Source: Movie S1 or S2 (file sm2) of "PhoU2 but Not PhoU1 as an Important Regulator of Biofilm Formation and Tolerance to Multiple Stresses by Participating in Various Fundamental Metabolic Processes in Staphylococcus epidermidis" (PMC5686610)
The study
The authors delete each of two phoU-like genes, phoU1 and phoU2, in Staphylococcus epidermidis strain 1457, a biofilm-positive clinical strain, and test growth, biofilm formation and stress tolerance.

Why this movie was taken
It belongs to a set of five on biofilm formation under flow. The strains in the study are the parent, the phoU1 deletion, the phoU2 deletion, and the phoU2 deletion carrying either a phoU2 plasmid or the empty plasmid. Which strain is filmed here is not stated and there is no label. Bacteria were seeded into a BioFlux 1000 channel, left 1 h at 37°C, then TSB medium flowed at 0.15 dyne/cm2. The image is a single grey bright-field view with no fluorescent marker. Images were acquired every 10 min; the file has 97 frames, about 16 h if all were kept. No clock or scale bar is printed.

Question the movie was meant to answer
How do the bacteria in the channel change over time under flow, and do they build up a biofilm?

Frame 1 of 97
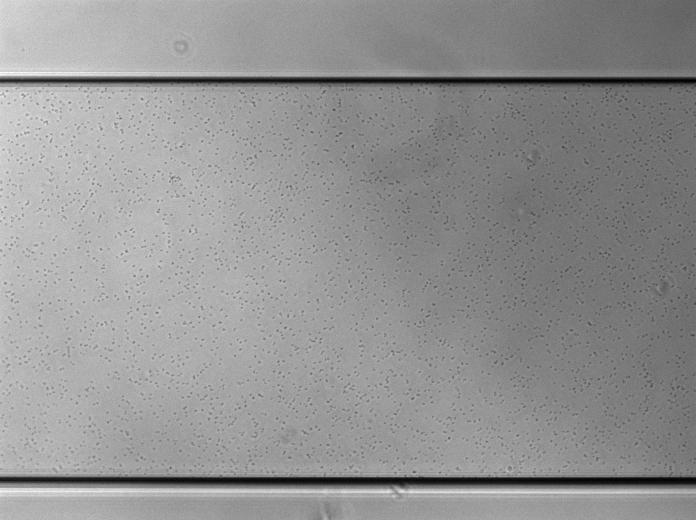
Staphylococcus epidermidis, a nonmotile coccus, is starting life as a sparse attached population on the floor of a flow channel. After the hour of settling at 37°C, single cells, pairs and a few small clusters lie scattered between the two channel walls, with no multilayered clump anywhere; without a label, contrast comes only from the cells' refraction of light, so living and dead cells look alike. The even scatter fits cells that sedimented and stuck individually, though one frame cannot show which are firmly bound.

In other work, this species attaches through surface proteins and the autolysin AtlE, whose lysis of some cells also releases DNA. Dividing cells then accumulate by holding together with the polysaccharide PIA, proteins such as Aap, and that DNA, while phenol-soluble modulins help shape and disperse the biofilm. PhoU proteins in other bacteria restrain phosphate uptake and signalling, and influence metabolism and stress tolerance; the experiment asks whether losing either one changes this build-up.

Flowing TSB will feed the cells while gentle shear carries off weakly held ones, so biomass will reflect growth and cohesion against detachment. The strain is unknown, and this seeding density alone cannot identify it.

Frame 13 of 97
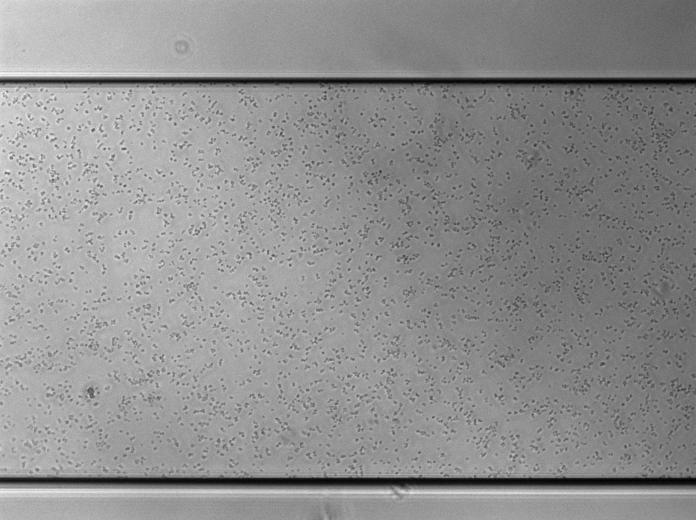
The attached staphylococci are multiplying on the channel floor from the start, with no clear lag. The share of floor they cover rises steadily from about 4% to 11% while the number of separate sites barely changes, so each site is gaining cells. Marks grow larger and more often paired, and by about 2 h, if every 10-min image was kept, many sites hold groups of several cells. Small shifts in focus may exaggerate cell size, but not this steady grouping.

More than four in five cells keep their place from one image to the next, so they are held firmly against the shear. Local division with daughters staying together therefore explains the change better than mass recruitment from the flow. *S. epidermidis* divides in successive perpendicular planes, which gives compact clusters rather than chains. The matrix that may help hold daughters is invisible here.

An increase of about two and a half times in two hours is smaller than unrestricted growth in rich medium would give, so slow division or daughter loss may contribute. One dense particle, perhaps an aggregate, lodged by frame 4 and has not clearly grown. The layer remains flat and patchy: microcolonies, not yet a mature biofilm.

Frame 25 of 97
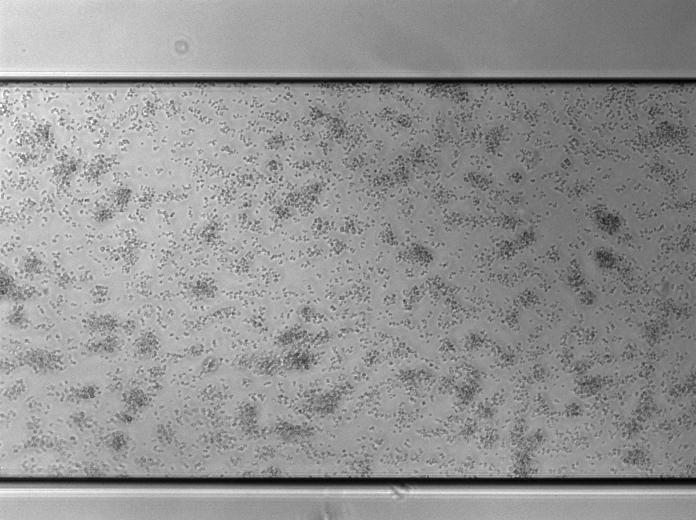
The staphylococci are moving from flat groups to raised microcolonies, so biofilm accumulation has begun. Between about 2 and 4 h, small groups first enlarge in place. From about 3 h many turn dense enough to block light, with cells overlapping out of focus, which indicates stacking into several layers. Several clumps trace back to fixed sites, supporting division with daughters held together, probably by PIA, proteins or DNA, none of which is visible here.

Growth of biomass is uneven: single cells, pairs and bare floor persist between the clumps. Some cells may divide slowly, but others probably lose daughters to the flow, while cohesive clusters keep theirs.

Division may not be the only source. In the last 20 minutes a dense patch, elongated along the channel, appears where cells had been sparse, faster than local doubling easily explains; cells or an aggregate carried along and caught there is likely. Other patches also stretch along the flow axis, consistent with shear spreading daughters downstream. Strain identity remains open.

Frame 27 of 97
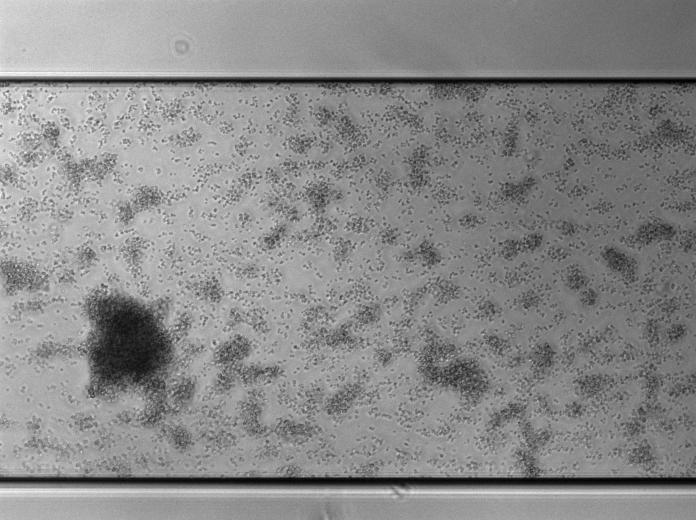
A very large aggregate of staphylococci has entered the view and is being held only loosely. It is absent at frame 25, present ten minutes later, and covers about a fifth of the channel's width, so division cannot have built it there. It probably broke from biofilm upstream. By frame 27 it has moved along the channel by about two-thirds of its own width, shifted slightly toward the far wall and changed its lobed outline while staying whole, as a soft, sticky mass would.

Smaller clumps creep the same way: two near the far end advance in both steps, while wall marks stay fixed. Flow therefore probably runs that way, and these cells grip one another better than the floor. In *S. aureus*, microcolonies roll along surfaces under flow; that may be happening here. The large mass could also gather clumps in its path.

The elongated patch I thought was caught before frame 25 has already left that spot, so not all biomass gained stays. Matrix and strain remain unseen.

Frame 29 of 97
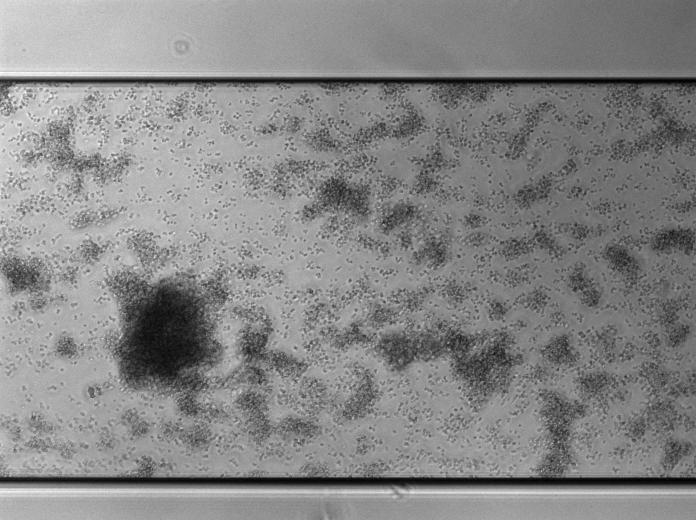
The staphylococcal biomass is being rearranged as much as grown. The large aggregate keeps creeping downstream but slows, covering about half its width over these 20 minutes, roughly a third of its earlier pace. Its dense core also enlarges by about a third, more than division should add so soon, so it is probably gathering or compacting neighbours. It now touches a patch that had been sitting ahead of it and barely moved, so it reached that patch and appears to be joining it, as I suggested it might. New contacts with attached cells could be acting as brakes.

The particle that lodged in the first half hour has outlasted the aggregate's passage. It stays fixed just behind the trailing edge, with a short string of cells running from it to the mass, so a firmly bound object resists a drag that moves the biofilm.

Clumps just ahead and farther along also advance, while others hardly shift. One mid-channel clump gains a long dense extension within ten minutes, too fast for division; incoming cells probably lodged against it. Another clump leaves its place near the far wall, exposing barer floor.

Cell-to-cell cohesion thus seems to exceed floor adhesion for many clumps, letting shear gather them into fewer, larger ones. What holds them together is unseen.

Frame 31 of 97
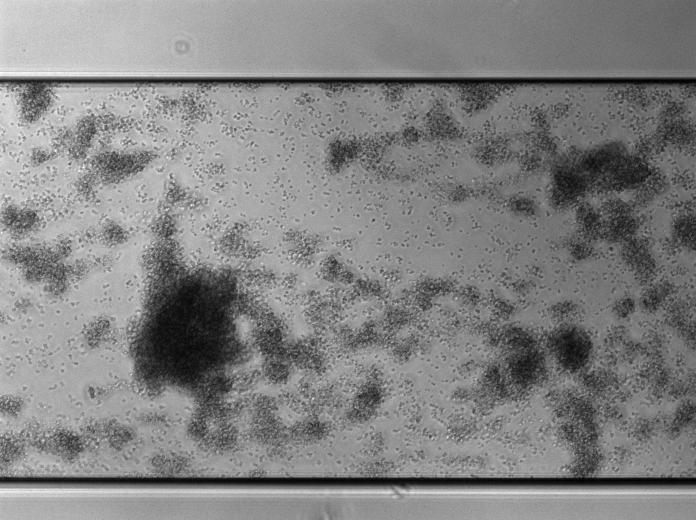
The staphylococci are being sorted by shear into fewer, denser clumps, with weakly held biofilm detaching in patches. Clumps in the far half of mid-channel shift downstream by frame 30, and ten minutes later that stretch is nearly clear of them. A large dense clump now sits farther downstream, probably built partly from these, though the 10-min gap prevents tracing them.

Many single cells and pairs persist on the cleared floor. Taller clumps catch more drag and probably tear away, while individual cells low in the flow hold on.

The elongated mid-channel patch rounds up into a compact mass, then moves on, as expected if its cohesive cells fold or roll together. This darkening is repacking more than growth.

The large aggregate creeps only about a quarter of its width. A strand of cells toward the far wall now joins it, probably from neighbouring patches, and an arm links it to the patch ahead, which supports merging and braking. The bonds involved remain unseen.

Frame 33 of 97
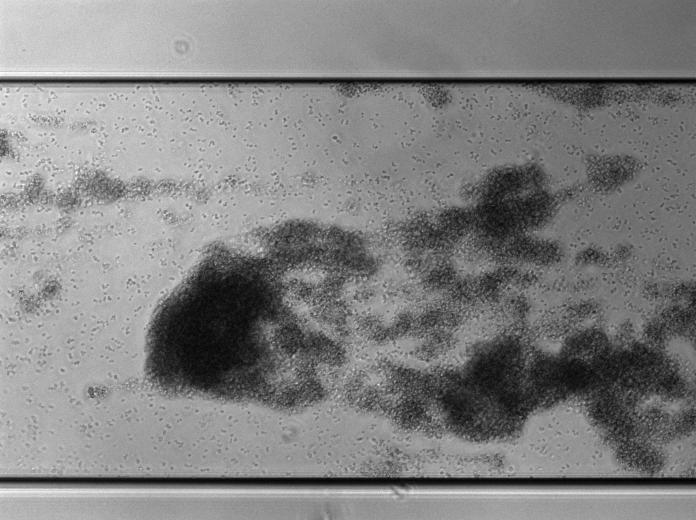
The biofilm is being stripped from much of the floor and regathered into one loosely connected network around and downstream of the large aggregate. A dense mass near one wall and several clumps near the other reach the upstream part of the view within ten minutes, then leave those places in the next ten. Meanwhile the downstream network gains thick branches, too fast for division, so it probably catches passing clumps. Single cells and pairs still hold the cleared floor.

The aggregate has nearly stopped, its upstream edge advancing about a tenth of its width. Its side arms swing downstream and its upstream face becomes smooth and rounded, as shear would shape a soft, cohesive mass pulling on new attachments.

The particle lodged since the first half hour still sits upstream of it, and the string of cells between them has lengthened as the aggregate moved on. This may be a stretched tether helping to anchor the aggregate, although cells settling in the particle's wake could look similar.

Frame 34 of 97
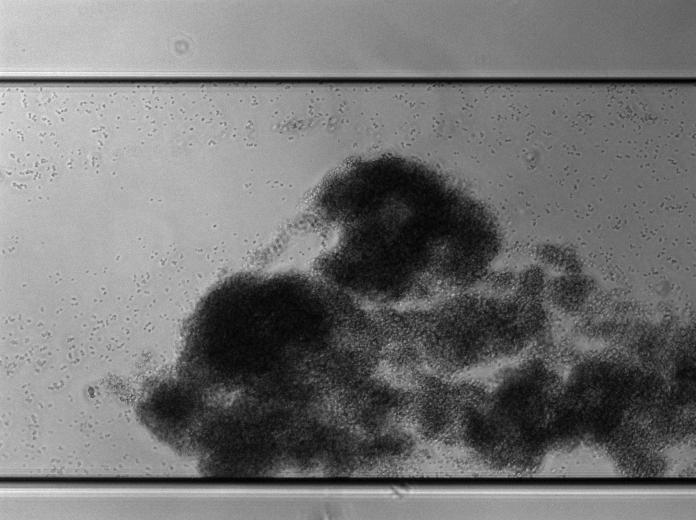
More large aggregates have probably arrived and lodged against the network, turning it into a partial plug of the channel. Within ten minutes a second dense mass sits beside the original one and slightly downstream, and other biomass fills the gap to the nearer wall. Division cannot supply this much so quickly. The upstream face of the first mass now lies about a tenth of the channel's width farther downstream, so the nearly stopped aggregate was probably pushed along. It may also have split or been reshaped, but the total in view has grown.

The floor supports arrival from upstream. Two lanes leading to the new biomass have lost most of their single cells and pairs, while cells persist between them and along the far wall. My earlier view that single cells survive clearing needs limiting: they resist flow, but passing sticky masses probably scrape or pick them up. Locally raised shear around the plug could also contribute.

The upstream particle has not moved, but the trail of cells now begins slightly beyond it and runs to a different lobe. The tether has therefore probably snapped or been torn off, and cannot be what holds the plug. A thin strand also links the two dense masses, consistent with strong cell-to-cell cohesion.

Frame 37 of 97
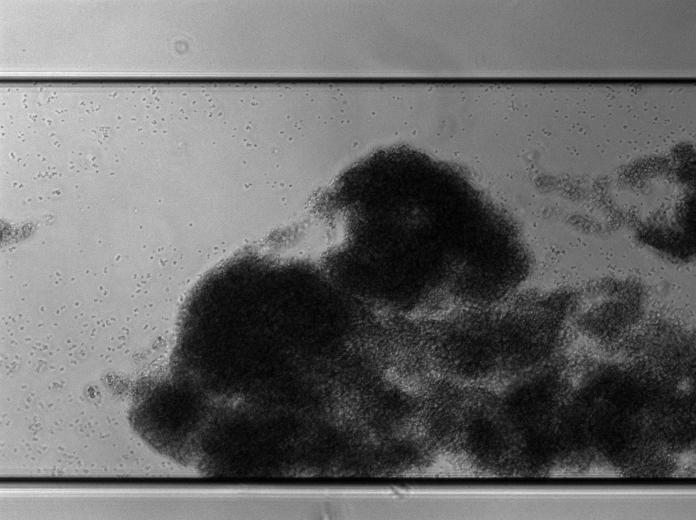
The lodged biofilm is now holding its place and thickening, probably by division as well as capture. Over about 30 min both dense masses broaden and darken while their upstream neighbours stay put. The small lobe at the plug's upstream edge bulges slightly against the flow, which drag alone should not cause and growth within an anchored, cohesive mass would. The second mass swells mostly downstream, where growth and shear push together, and gaps within the network narrow. Compaction or unseen captured clumps may also contribute.

Delivery continues through the open lane by the far wall. A lobed aggregate appears within ten minutes, moves downstream by about a fifth of the channel's width in the next ten, then slows sharply, trailing strands of cells whose upstream ends shift less than its dense body. These strands probably stretch and act as brakes. A loose patch near that wall disappears as it arrives, and single cells thin out there, consistent with scraping or pick-up. Another small clump has just entered mid-channel.

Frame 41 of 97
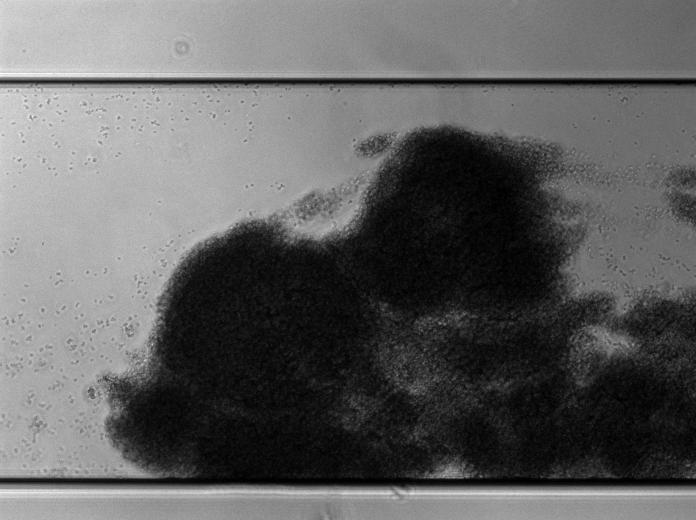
The lodged biofilm is now growing outward as an anchored colony, while the lane beside it keeps shedding material. Over 40 min the upstream lobe and the first mass advance steadily against the flow, by about a twentieth of the channel's width. This strengthens the case for division inside a cohesive mass fed by fresh TSB, since drag would push the other way; small captured clumps may add to it.

The second mass behaves differently. Between frames 38 and 39 its upstream hook smooths away and its body shifts downstream, a soft mass yielding to shear, and then it swells and darkens. The gap to the far wall narrows by about a third, probably raising local shear.

That lane is a transit route: the lobed aggregate leaves, and fresh looped clumps replace it and are mostly gone by frame 41, so the strand braking I described was temporary. A thin strand of cells trailing from the second mass's downstream shoulder resembles a streamer. Exposed floor cells remain sparse, so daughters there are probably lost or growth is slow.

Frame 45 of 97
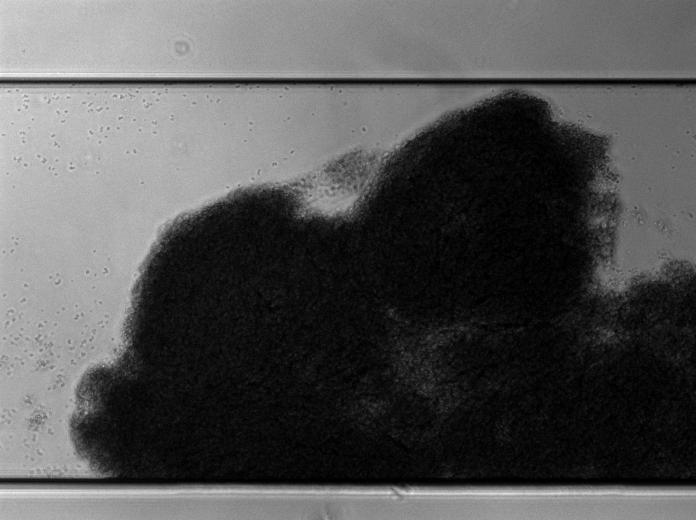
The anchored biofilm is spreading in several directions and has almost bridged the channel. Its upstream front advances steadily, by nearly a tenth of the channel's width in 40 min, about one and a half times the earlier pace. The particle that lodged in the first half hour stays fixed while the front reaches and then covers it. Biomass is thus expanding over a fixed point against the flow, best explained by division within a cohesive mass, probably fed by fresh TSB at its exposed face. Captured cells may add some. Gaps in the downstream network darken too, so it is filling in or thickening.

The second mass grows toward the far wall, shrinking that gap from about a tenth to a few hundredths of the channel's width. Its tip leans progressively downstream, as a soft mass under drag would. Its trailing strands persist until frame 44, then most vanish within ten minutes, probably torn off or pulled back into the mass; the streamer I noted was temporary. Flow may still pass above the biofilm, whose height is unseen.

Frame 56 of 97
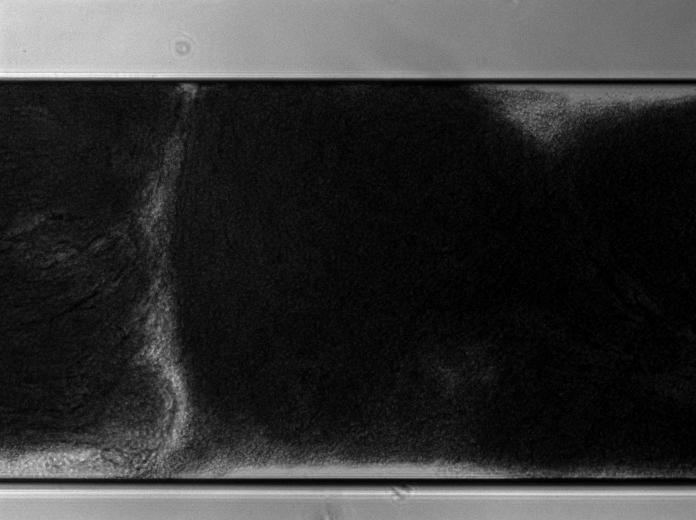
The staphylococcal biofilm first nearly sealed the channel by growth, then was shoved downstream by a huge arriving mass. Through frame 54, its upstream lobe passed out of view and the first mass spread upstream and toward the far wall, leaving only a narrow gap. The second filled its downstream hollow. This smooth outward expansion best fits division in a cohesive, anchored mass. A dark crease is visible beside the pale interior patch by about frame 46, and more branch around it from frame 48, probably buckling as confined growth compresses it. Floor cells upstream thinned, probably swept off.

Within the next 20 minutes, biomass filled the formerly open upstream floor, far too fast for division. The notch between the older masses moved downstream by about two-fifths of the channel's width, the first mass met the far wall, and a pale strip opened along the near wall where it had been attached. Wall adhesion evidently failed before cohesion. A bowed seam and curved folds suggest soft biofilms pressed together, probably driven by pressure behind the narrowed channel. Remaining flow is unmeasured, but nutrient supply may now be restricted.

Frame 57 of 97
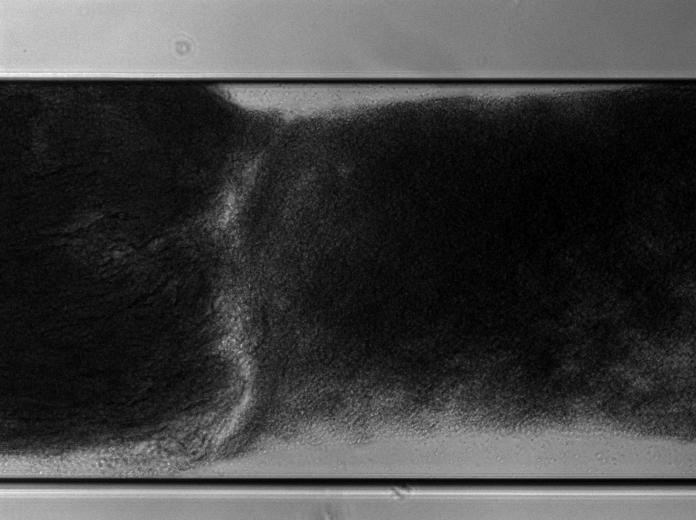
The staphylococcal plug is giving way along the walls, and the older biofilm is apparently being stretched as it is driven downstream. Within ten minutes the seam and the folds just upstream advance together by nearly a fifth of the channel's width, so the arriving mass moves largely as one cohesive body. The notch between the older masses leaves its former place, and a pale interior patch probably shifts about half a channel width. If that match is right, the downstream material outpaces the seam, pulling the biofilm longer, narrower and thinner; its greater transparency and retreat from both walls fit this. Division cannot explain such changes.

The near-wall strip widens to about a tenth of the channel's width, with only sparse cells or small debris left there, while a new pocket opens along the far wall. Wall adhesion is thus failing again before cohesion, although tearing or partial loss downstream could also thin the mass. The near-wall opening may relieve pressure and improve the nutrient supply I thought was restricted, but flow itself remains unmeasured.

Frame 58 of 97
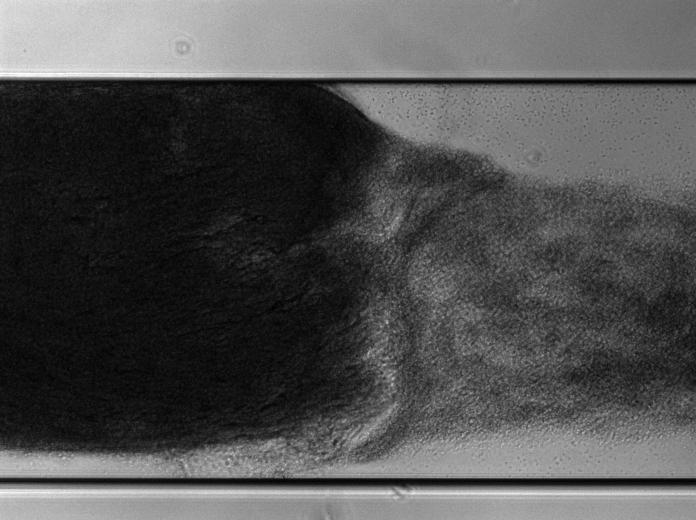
The biofilm plug is now failing fast: the arriving mass advances nearly two-fifths of the channel's width in ten minutes, about twice its previous pace, and the older biofilm ahead of it thins dramatically. The seam and the folds behind it travel together, so the arriving mass still moves largely as one cohesive body, while material just downstream turns from opaque to translucent.

The older biofilm probably stretches into a thinner neck as material ahead is pulled away. Peeling of its upper layers, or arrival of a thinner region, could look similar; death or dispersal need not be invoked. It also draws back from the far wall, where the pocket widens to about a quarter of the channel's width.

Scattered single cells dot this exposed pocket. They may have stayed bound when the cohesive mass slid off, settled afterward, or be drifting in the medium; one frame cannot tell. Less biomass now blocks the downstream side, so weaker resistance and lost wall grip probably explain the acceleration, although pressure and flow are unmeasured.

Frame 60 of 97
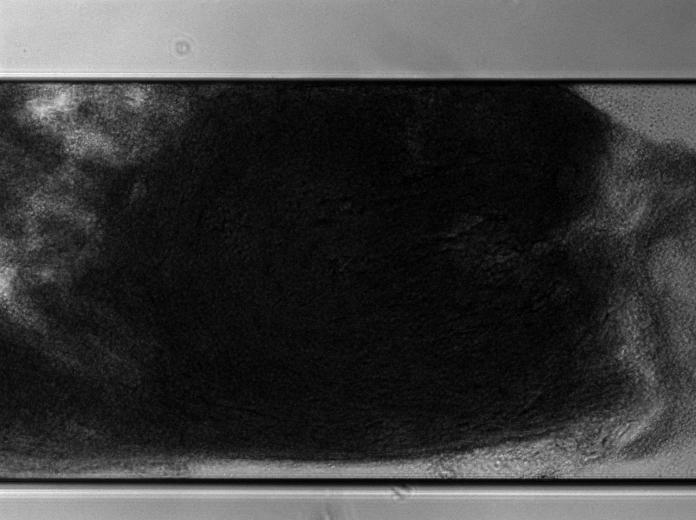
The biofilm plug is moving by stick and slip: it grips, then lets go. Over the first ten minutes the arriving mass hardly advances, holding its contact along the far wall; in the next ten it jumps about three-fifths of the channel's width. My earlier picture of a plug accelerating as resistance fell was too simple. Drive from the flow, or gradual weakening of wall contacts, probably frees it at intervals.

The jump carries seam, pale creases and the thin sheath beside the near wall together with little distortion, so these staphylococci remain far better bound to each other than to the channel. During the pause, the translucent neck changes most farther downstream while its end at the seam stays fixed, which supports stretching, though loss of upper layers could contribute. The single cells in the far-wall pocket do not stay put even while the plug does: almost none keeps its place over these ten minutes, so most are loose or drifting, not a bound bottom layer.

Thinner, patchy biomass now follows the dense mass, still spanning most of the channel. It may be a looser trailing region or a separate aggregate. Division cannot account for such rapid replacement, and the matrix remains unseen.

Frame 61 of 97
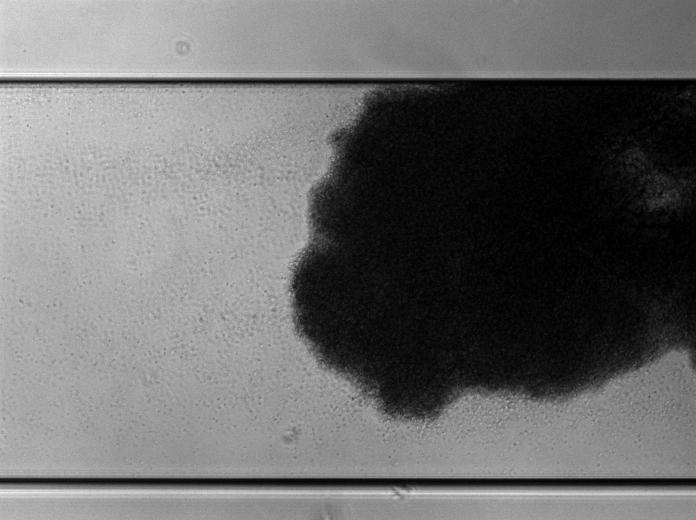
The staphylococcal plug has largely broken away: within ten minutes most of the biomass blocking the upstream half of the view, including the looser trailing material, is gone. Such abrupt, wholesale loss fits mechanical detachment (sloughing) under flow better than gradual cell death or enzymatic dispersal, although matrix weakening could have primed it.

A dense mass still touches the far wall. It may be the rear of the former plug or a newly arrived aggregate; the ten-minute gap hides which. Its upstream face is well defined and lobed, without trailing strands, suggesting a cohesive outer surface, perhaps built from merged microcolonies, more than a freshly stretched tear.

The vacated space shows only sparse single cells and small groups. Some may have stayed attached as the overlying mass slid off, but others may be shed cells drifting in the medium, as those in the far-wall pocket seemed to be; one frame cannot separate them. An open lane now runs beside the near wall, so fresh TSB can probably reach the mass's exposed face again.

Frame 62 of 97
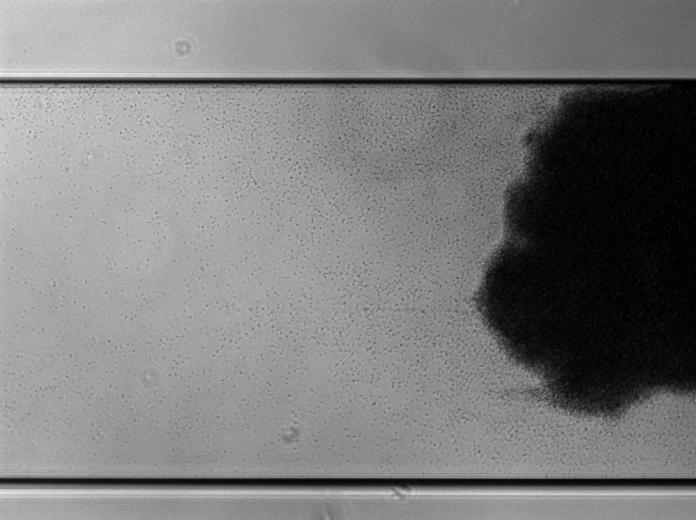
The remaining staphylococcal mass has let go and slid downstream as one body, by nearly half the channel's width in ten minutes. Its upstream lobes and the notches between them travel together almost unchanged, so cohesion again outlasts adhesion. Its edge along the far wall moves too, so any grip there was temporary.

Many separate cells and small groups now lie in the space the mass has left, densest close behind it. They need not be a bound bottom layer. Upstream, where the space was already open ten minutes ago, almost no cell stands where one stood before, whereas seeded cells held their places at the start. Those upstream are therefore loose or suspended, probably shed from the biofilm or carried in from farther up the channel, and the cells just behind the mass may be too. Sliding has evidently left few firmly attached cells. Sharper focus makes cells upstream look more numerous, so I would not read growth there.

The foremost lobe has become pointed, with a faint line of cells trailing upstream from its tip and short streaks behind a lower lobe. These may be stretched tethers or strands pulled from the mass. Viability is unseen.

